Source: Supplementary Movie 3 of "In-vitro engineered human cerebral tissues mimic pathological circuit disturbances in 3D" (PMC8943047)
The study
The authors grow 3D cerebral tissues from human induced pluripotent stem cells in Matrigel. They culture two tissues side by side in a PDMS chip, in separately accessible chambers divided by a porous membrane (8 µm pores) that lets neurites cross, to build an in-vitro model for studying brain network disorders such as epilepsy.

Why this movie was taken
It is the drug-treatment experiment, on tissues about 6 weeks old (day 45). Cells are loaded with the calcium dye Fluo-4 (greyscale, brighter when intracellular calcium is higher). Penicillin G, which blocks GABA-A receptors, is added to the left chamber only; the right chamber is untreated. Widefield fluorescence, one image every 10 s. According to the methods, baseline imaging lasts 15 min, then the chip is taken off the microscope for about 3 min for the addition and put back, so a gap or small shift may be seen then. The printed clock (read as min:s) runs from 00:00 to 28:50. Scale bar 250 µm.

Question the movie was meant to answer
Does calcium fluorescence or activity in either chamber differ before and after the drug is added to the left one, and if so, where and when?

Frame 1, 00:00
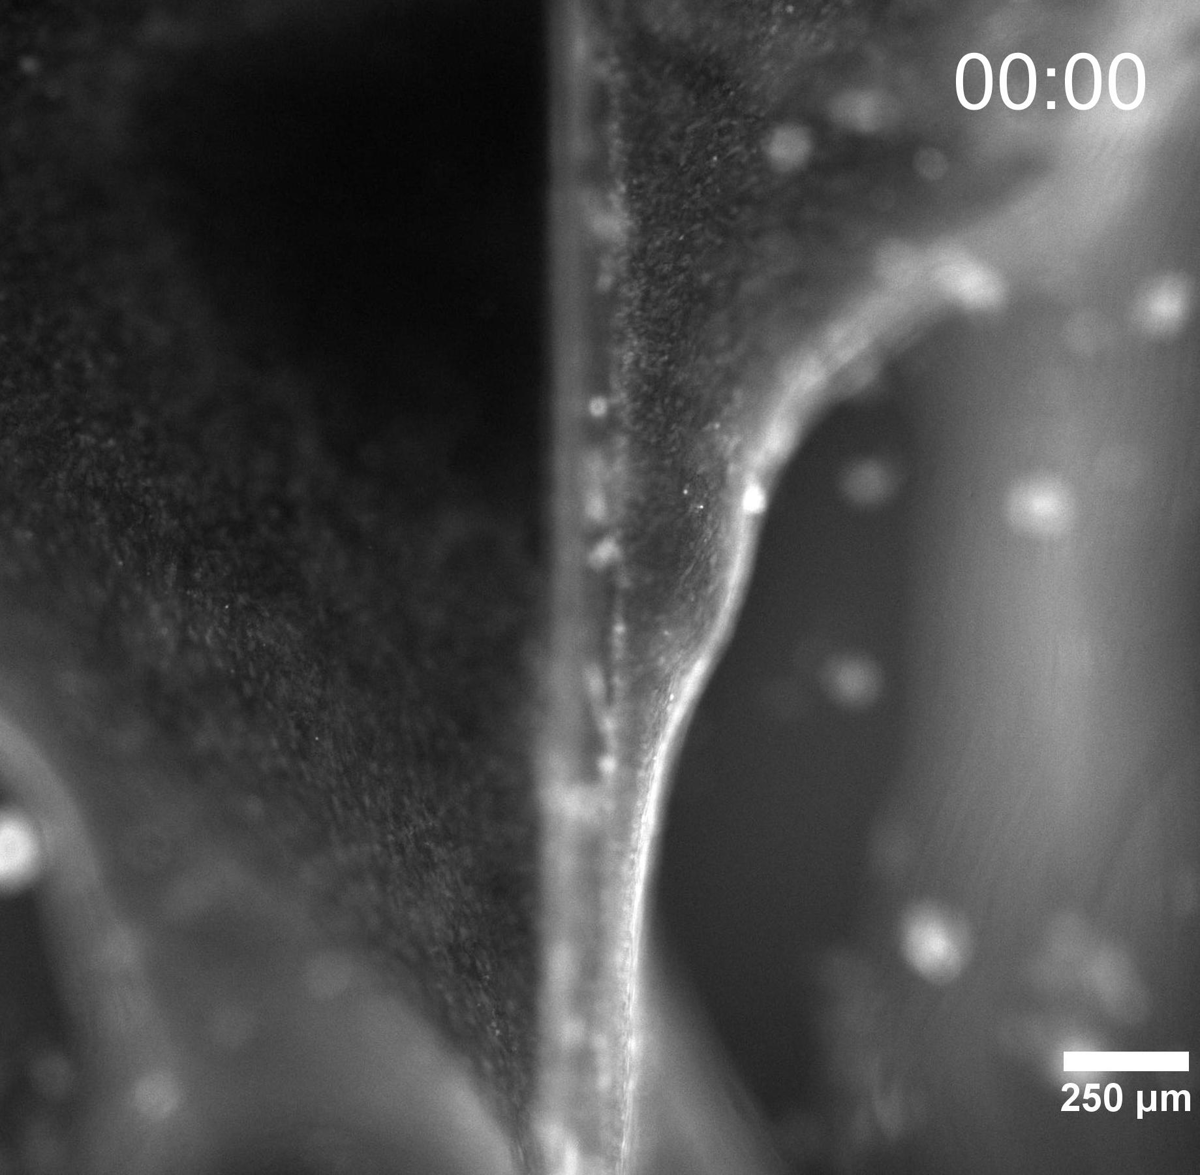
Two cerebral tissues grown from human iPSCs lie on either side of a porous membrane, the upright band between the chambers. At about six weeks, such tissues typically contain neural progenitors and young neurons, mostly glutamatergic with some GABAergic cells. When neurons fire, calcium enters through voltage-gated channels and NMDA receptors, and Fluo-4 brightens. GABA-A receptors pass chloride and normally restrain firing, so blocking them with penicillin should disinhibit the left network. In neurons this young, however, chloride may still be high enough for GABA to depolarise, which would make the effect weaker or even reverse it. If neurites through the 8 µm pores have formed working synapses, the untreated right tissue could respond too, although drug leaking through the pores could mimic this.

This is the untreated baseline. The left tissue is a dim, finely grained, probably cell-rich sheet sloping down toward the membrane, with an almost signal-free area above it. The right tissue is brighter, especially along a dense edge that curves down to the membrane and borders a darker space. That difference may reflect thickness, dye loading or focus rather than activity. One frame cannot reveal firing, and no crossing neurites are resolved. At one image per 10 s, only slow or sustained calcium changes will be followed reliably.

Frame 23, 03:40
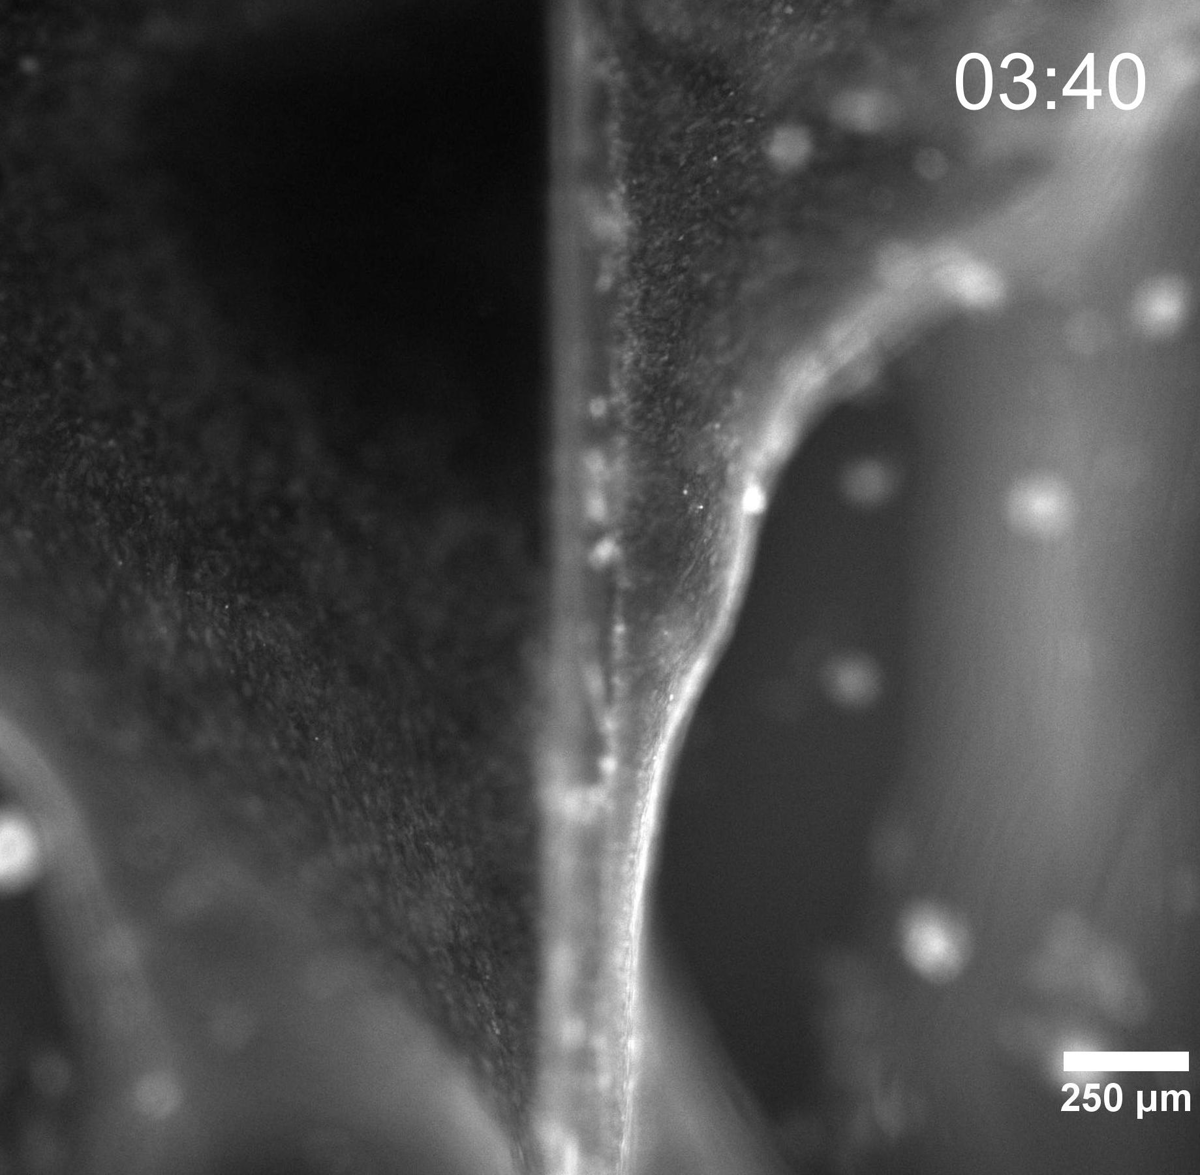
Single cells in the membrane band are raising calcium, some repeatedly, while both untreated networks stay quiet as a whole. One cell in the upper band flashes around 00:30 and again at 02:20 to 02:30. One in the lower band stays bright from about 01:20 to 03:20. Between 02:50 and 03:10 three more light, in the middle, lower and bottom parts, and have faded or are fading by 03:40. Neighbouring structures keep their place and sharpness, so these are probably calcium transients in neurons, progenitors or glia rather than focus changes. The three later rises overlap across more than a millimetre, but with so many cells flaring, chance overlap suffices.

In the left tissue only two faint, brief flashes appear, near 01:20 and 02:10, and the fine-grained sheet otherwise keeps its pattern. Neither tissue shows a sustained or synchronous rise. Small neurons could still be firing: single action potentials cause calcium rises lasting about a second or less, which sampling every 10 s and widefield blur would mostly miss.

The right tissue's diffuse glow weakens by about a tenth, more likely from dye bleaching than falling calcium, and this drift matters for the later drug comparison.

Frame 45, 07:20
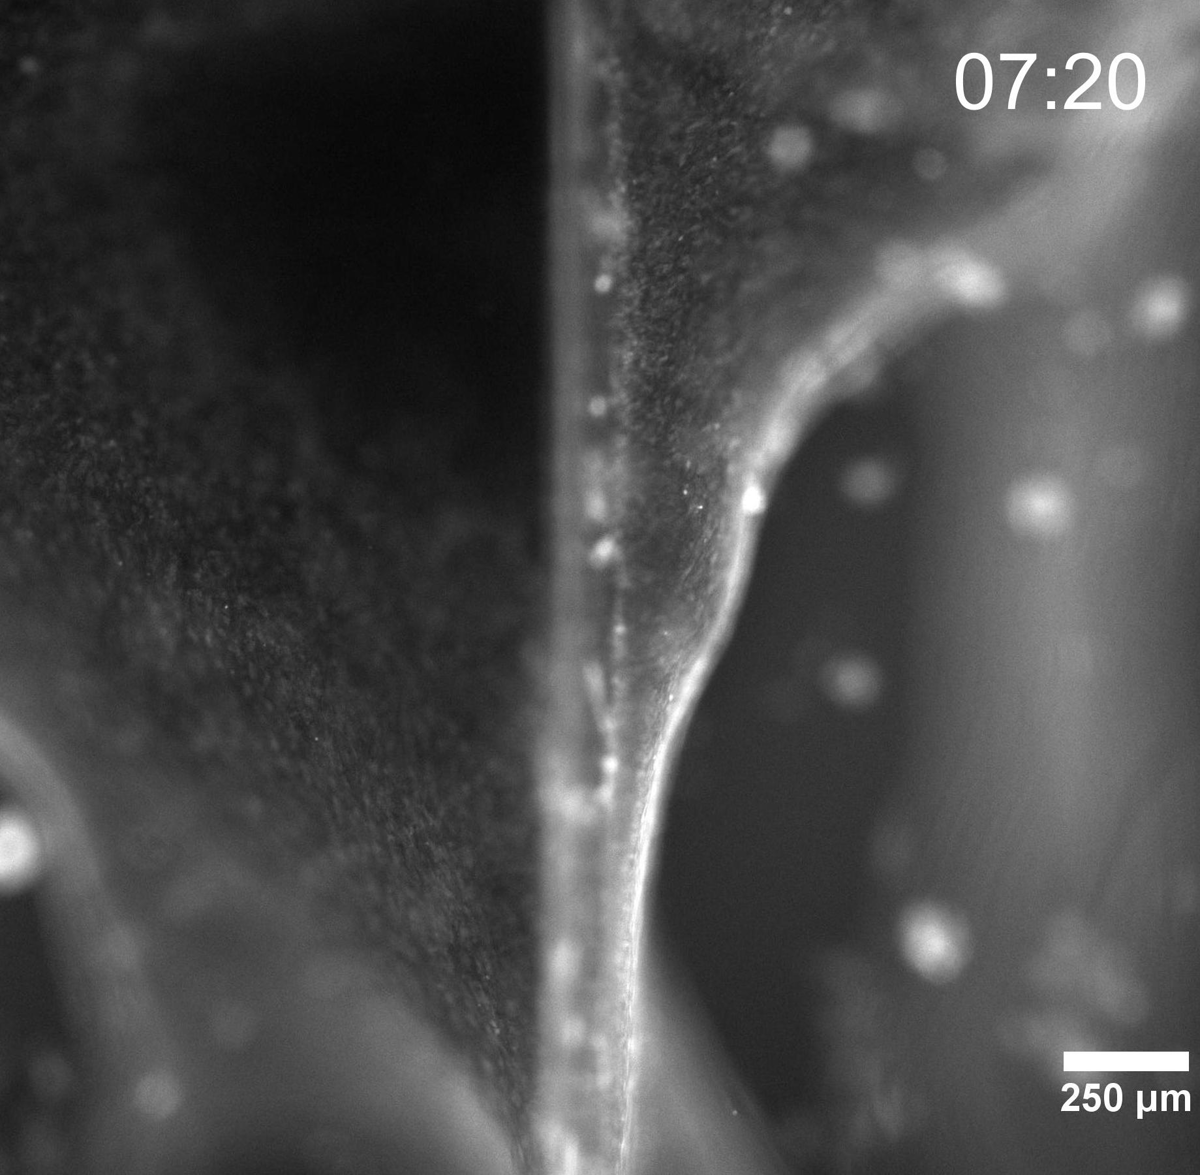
Before any drug, scattered cells are probably raising calcium one at a time while the networks as a whole stay quiet. In the membrane band, one cell-sized spot flares around 05:30 in the lower part, another in the middle brightens around 06:10, and the upper cell that flashed near 02:20 is bright again at 07:20, so at least one cell fires repeatedly. A middle-to-lower neighbour rises twice, near 05:00 and 06:30. Blurred, out-of-focus spots also come and go in the right chamber, near the dense edge at 05:30 and farther from the membrane later. Neighbouring structures hold their position and sharpness, so a focus shift or tissue movement explains these poorly.

The rises are local and their timing shows no consistent relation between cells, which fits spontaneous transients in immature neurons, progenitors or glia better than synaptically driven bursts; Fluo-4 alone cannot say which. The left sheet shows no clear change. The right tissue's diffuse glow continues its slight fade, consistent with bleaching. Such isolated flashes are therefore part of the baseline, and a drug effect would have to exceed them.

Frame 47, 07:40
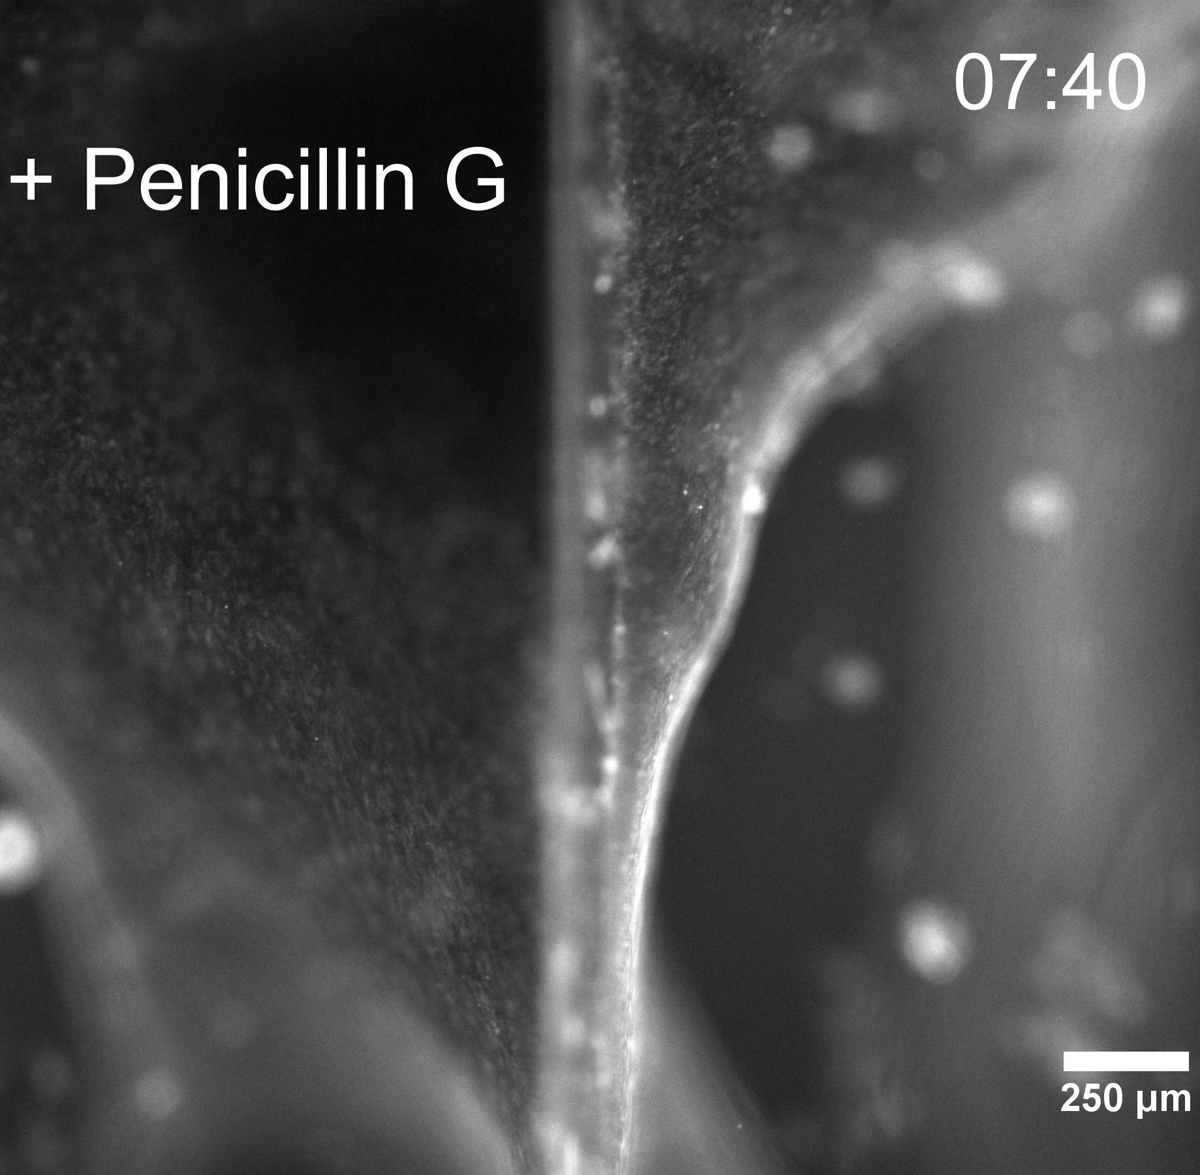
Penicillin G is now marked as added to the left chamber, but this image probably still shows the untreated baseline. Both tissues keep exactly the position, focus and brightness they had at 07:20, although the chip has to leave the microscope for the addition. The left sheet keeps the same grain, and the right tissue is likewise unchanged. The cell in the upper membrane band is still lit from its baseline rise, and a smaller one lower in the band has just brightened; neither should be credited to the drug.

This quiet image therefore says nothing about drug sensitivity. Even once applied, penicillin is a weak blocker that plugs the open GABA-A chloride pore, so it acts only where GABA or background activity is opening the channels. It must also diffuse through medium, Matrigel and tissue, probably taking minutes to reach cells hundreds of micrometres deep.

The exact exposure time is uncertain. The label comes earlier than the 15-min baseline in the methods, so part of the baseline may have been left out.

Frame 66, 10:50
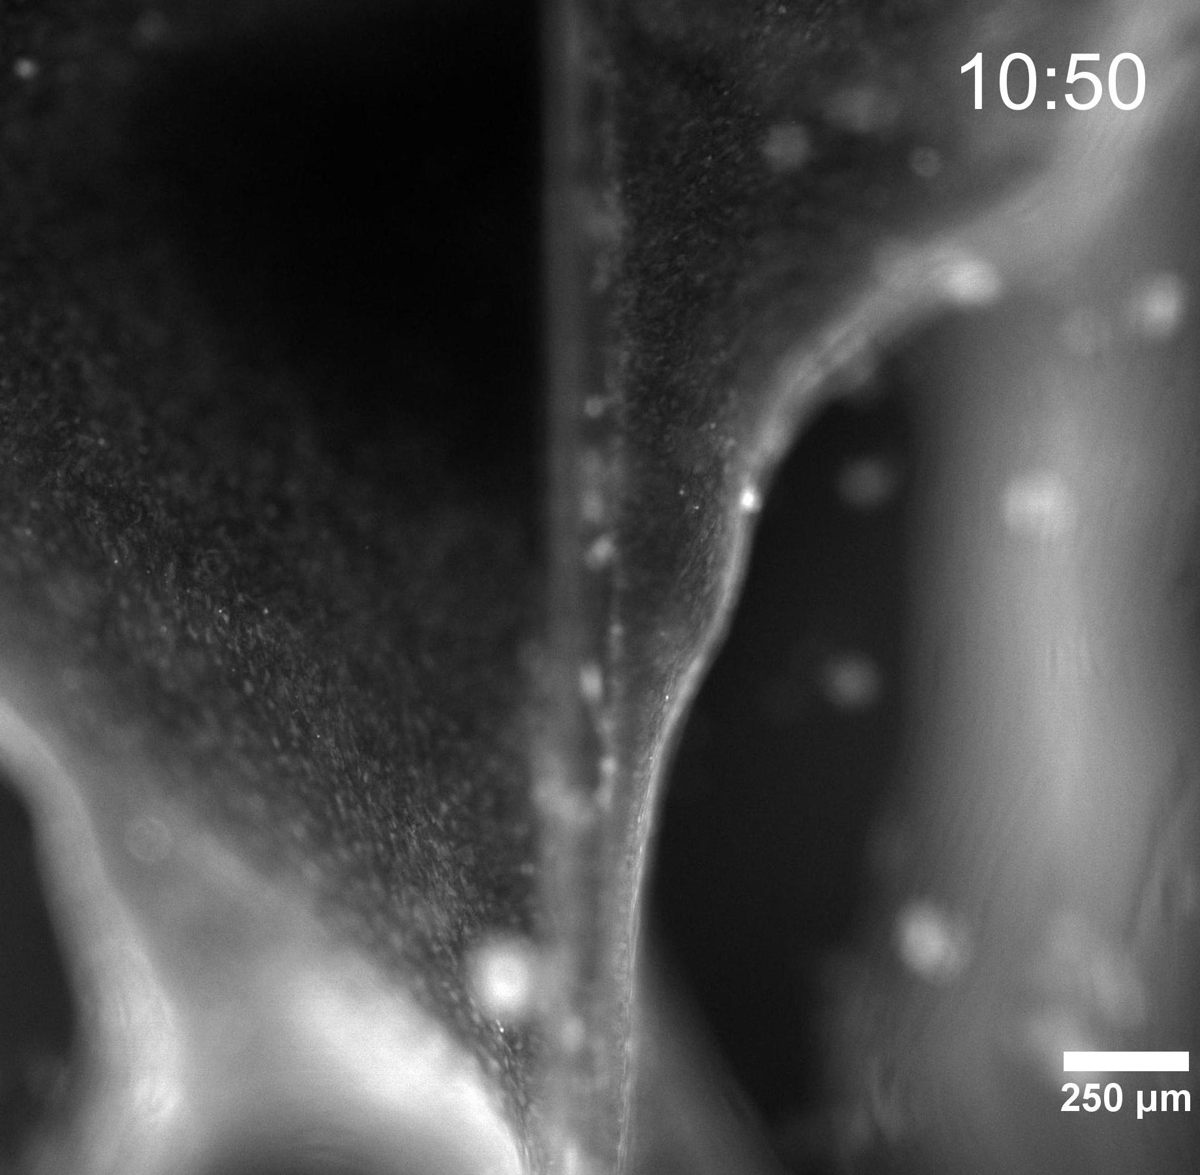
The drug-treated left tissue now glows more strongly, consistent with raised calcium after GABA-A block, but the rise appears in the first live image after the chip was handled. One identical still is shown from 07:40 to 10:40, standing in for the roughly three minutes of drug addition, so nothing about the network's first response was recorded. At 10:50 the left tissue's thick lower part is about twice as bright, as a broad glow, and the small cells along its slope stand out more sharply.

On the untreated side, the dense edge and the sheet beside it lose about 40% of their signal and nearby membrane-band spots dim, while the tissue farther from the membrane brightens by about a quarter. There is no clear spread across the membrane, and such opposite changes on one untreated side point to refocusing or altered background light.

Disinhibited neurons could hold calcium high through repeated firing, but no onset or wave is captured. A large bright body, probably a loose cell clump, has left the far-left margin and one now lies beside the membrane, while the fixed structures shift slightly and dark spaces darken. Fluid flow, refocusing or changed background light could therefore account for much of the rise.

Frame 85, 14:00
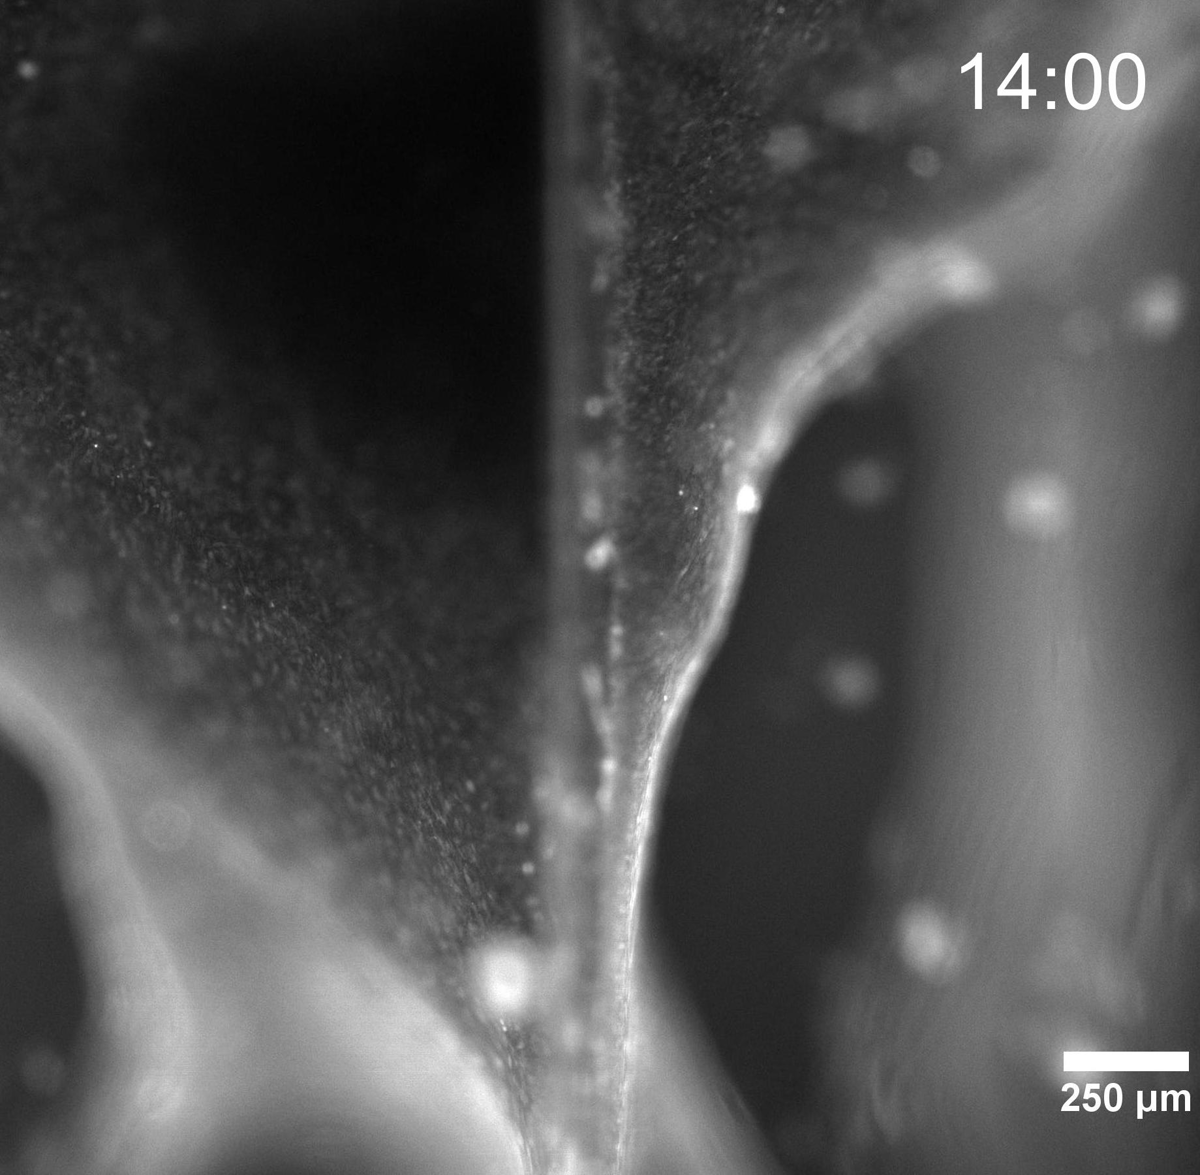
Two neighbouring cells beside the membrane in the treated chamber begin to pulse calcium together. They light as a pair at about 12:10, from 12:50 to 13:10, and from 13:40 to 14:00, fading nearly to background between. They lie about 80 µm apart and rise in the same images, which fits shared synaptic input or direct coupling; no such pulses were seen there at baseline, although focus differed then.

The thick lower tissue mostly keeps its raised glow. The part nearest the membrane dims over three minutes but stays almost twice as bright as before the drug, and the part farther away hardly changes. No wave crosses it. The tissue's lower edge meanwhile creeps upward by roughly 75 µm while the membrane stays put, and different cells along the slope come into focus. Settling after handling could therefore change the glow without a change in calcium.

The untreated tissue is recovering from the same disturbance. Its diffuse glow far from the membrane falls by 11:30, returns above its baseline level near 12:30 and eases again, while the sheet beside the dense edge regains most of its brightness. The bright spot on that edge, already bright before the drug, dims and recovers with it. Membrane-band cells flare separately, one strongly at 13:30, as at baseline.

